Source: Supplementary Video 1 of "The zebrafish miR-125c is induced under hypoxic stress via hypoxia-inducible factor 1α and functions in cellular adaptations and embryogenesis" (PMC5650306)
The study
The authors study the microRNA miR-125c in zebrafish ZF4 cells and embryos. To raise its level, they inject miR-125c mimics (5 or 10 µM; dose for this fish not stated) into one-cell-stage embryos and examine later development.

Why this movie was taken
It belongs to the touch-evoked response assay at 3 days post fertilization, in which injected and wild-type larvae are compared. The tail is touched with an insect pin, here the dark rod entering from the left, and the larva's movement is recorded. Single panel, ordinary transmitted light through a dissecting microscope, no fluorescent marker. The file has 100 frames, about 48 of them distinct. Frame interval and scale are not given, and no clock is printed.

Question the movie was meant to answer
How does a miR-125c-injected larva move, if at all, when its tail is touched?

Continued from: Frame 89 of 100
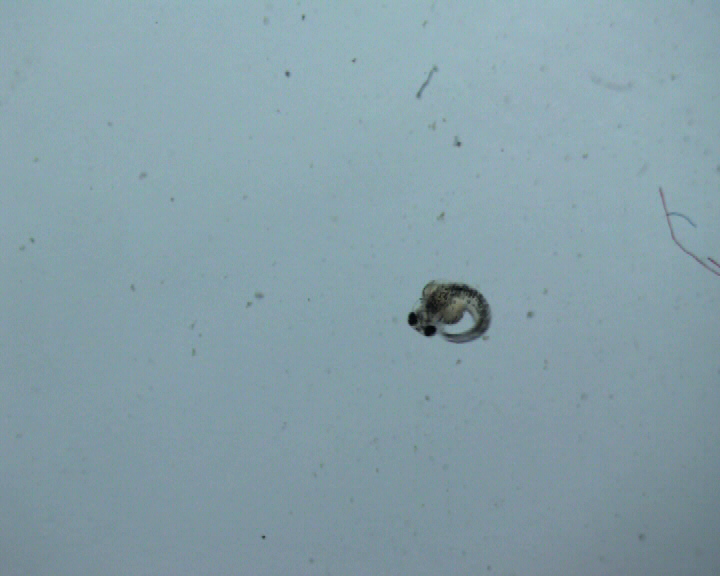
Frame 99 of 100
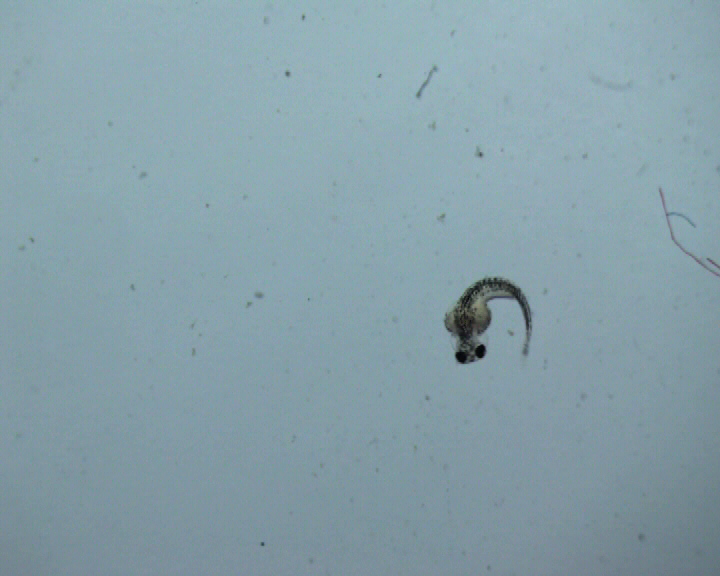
The larva's motor circuit is still active as the recording nears its end, and the fish makes slightly more than one further turn toward the concave side. It first unfolds from the tight curl, swinging its head through nearly half a turn, and stays wide open for another fifth of a turn. It then partly closes, and head and tail rotate together through about a third of a turn as a nearly constant hook, bent about as much as the hook it held before it responded. The blurred tip suggests small tail strokes are driving this, though coasting may contribute.

When the heading has passed its starting direction, the tail is an open hook rather than a tight curl, so posture and heading are again not locked together. The return to about the resting bend could mean that the bout is winding down, but one shallow closing cannot show that.

The yolk moves less than a head's length and no opposite bend appears. Overall, this larva can respond and sustain movement but does not escape, probably because its twisted axis turns thrust into spinning; unequal left-right drive or muscle strength remains possible.

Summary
In wild-type larvae, touch-sensitive neurons signal through the spinal cord and hindbrain to motor neurons, and alternating trunk contractions turn a fast bend into swimming. This larva begins with a hooked body, bent about 190 to 210 degrees from head to tail tip. From frames 1 to 17 it shows no visible escape as the pin overlaps its tail and nears its head, although contact is uncertain. The shift at frame 21 carries the whole animal and looks mostly passive. At about frame 29, with the pin over the trunk behind the yolk, it abruptly rolls and curls, perhaps partly pushed; by frame 31 it has moved clear, so a sensory-to-motor path probably works.

From frame 34 the tail opens and closes while the body turns toward its concave side. This continues after the pin leaves (frames 46–48) and is still under way at frame 99, over about six to seven revolutions with little net travel. The total bend ranges from about 130 to 255 degrees, on both sides of the resting hook, so muscle on both sides probably works about a bent midline. A lasting trunk bend, probably twisted, seems to turn thrust into spinning. The frame interval is unknown, so no durations can be given.

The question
Partly answered. The larva does move: after an initial period without visible response, it probably reacts to the pin at frames 29–31, then circles on the spot (frames 34–99) rather than swimming away. Frames 34, 48 and 99 show the recurring one-sided curve and small displacement. Complete paralysis is ruled out, and complete touch insensitivity is unlikely.

The supplement labels Video 1 as impaired motor function and Video 2 as normal. The paper's other movie, presumably Video 2, shows a straight larva that also stays put while the pin lies over its tail for many frames, then leaves almost the whole view in one recorded step with an S-shaped tail. The early silence here is therefore not clear evidence of poor sensitivity; the contrast lies in body shape and failure to travel. Contact force and latency cannot be judged, and unequal motor drive or an inner-ear defect could contribute to the circling. No label on the file states this fish's treatment or dose, and one fish of each kind cannot show that miR-125c causes this behaviour.

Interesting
1. The axis is flexible yet always curves the same way, and the yolk extension lies on the concave side from frame 1 onward (also frames 34, 48, 99). This could mean a twisted, partly ventral curvature. In other zebrafish, loss of the Reissner fibre, which needs working cilia to form, leaves a curled-down axis (PMC6089837); faulty notochord or muscle are alternatives. A lasting bend is likely; its cause is a guess. Anaesthesia would show what curve remains without muscle drive, and muscle, notochord, cilia and Reissner fibre staining could locate the defect.

2. The tail opens well past its resting hook (frames 40, 44, 72), which recoil alone should not do. Convex-side muscle is probably active, though momentum could contribute. Normal larvae beat their tails mainly at 20 to 40 per second (PMC7029186), so this recording probably misses strokes. High-speed filming or paired left-right motor nerve recordings would test whether drive is balanced.

3. A clear bulge lies behind the eyes beside a bulky yolk (frames 1, 34), and is seen in profile at frame 29. Pericardial oedema is likely, and could reflect poor heart function or fluid balance. Imaging heartbeat and blood flow would test this, with control-mimic siblings and miR-125c inhibitor rescue testing specificity.

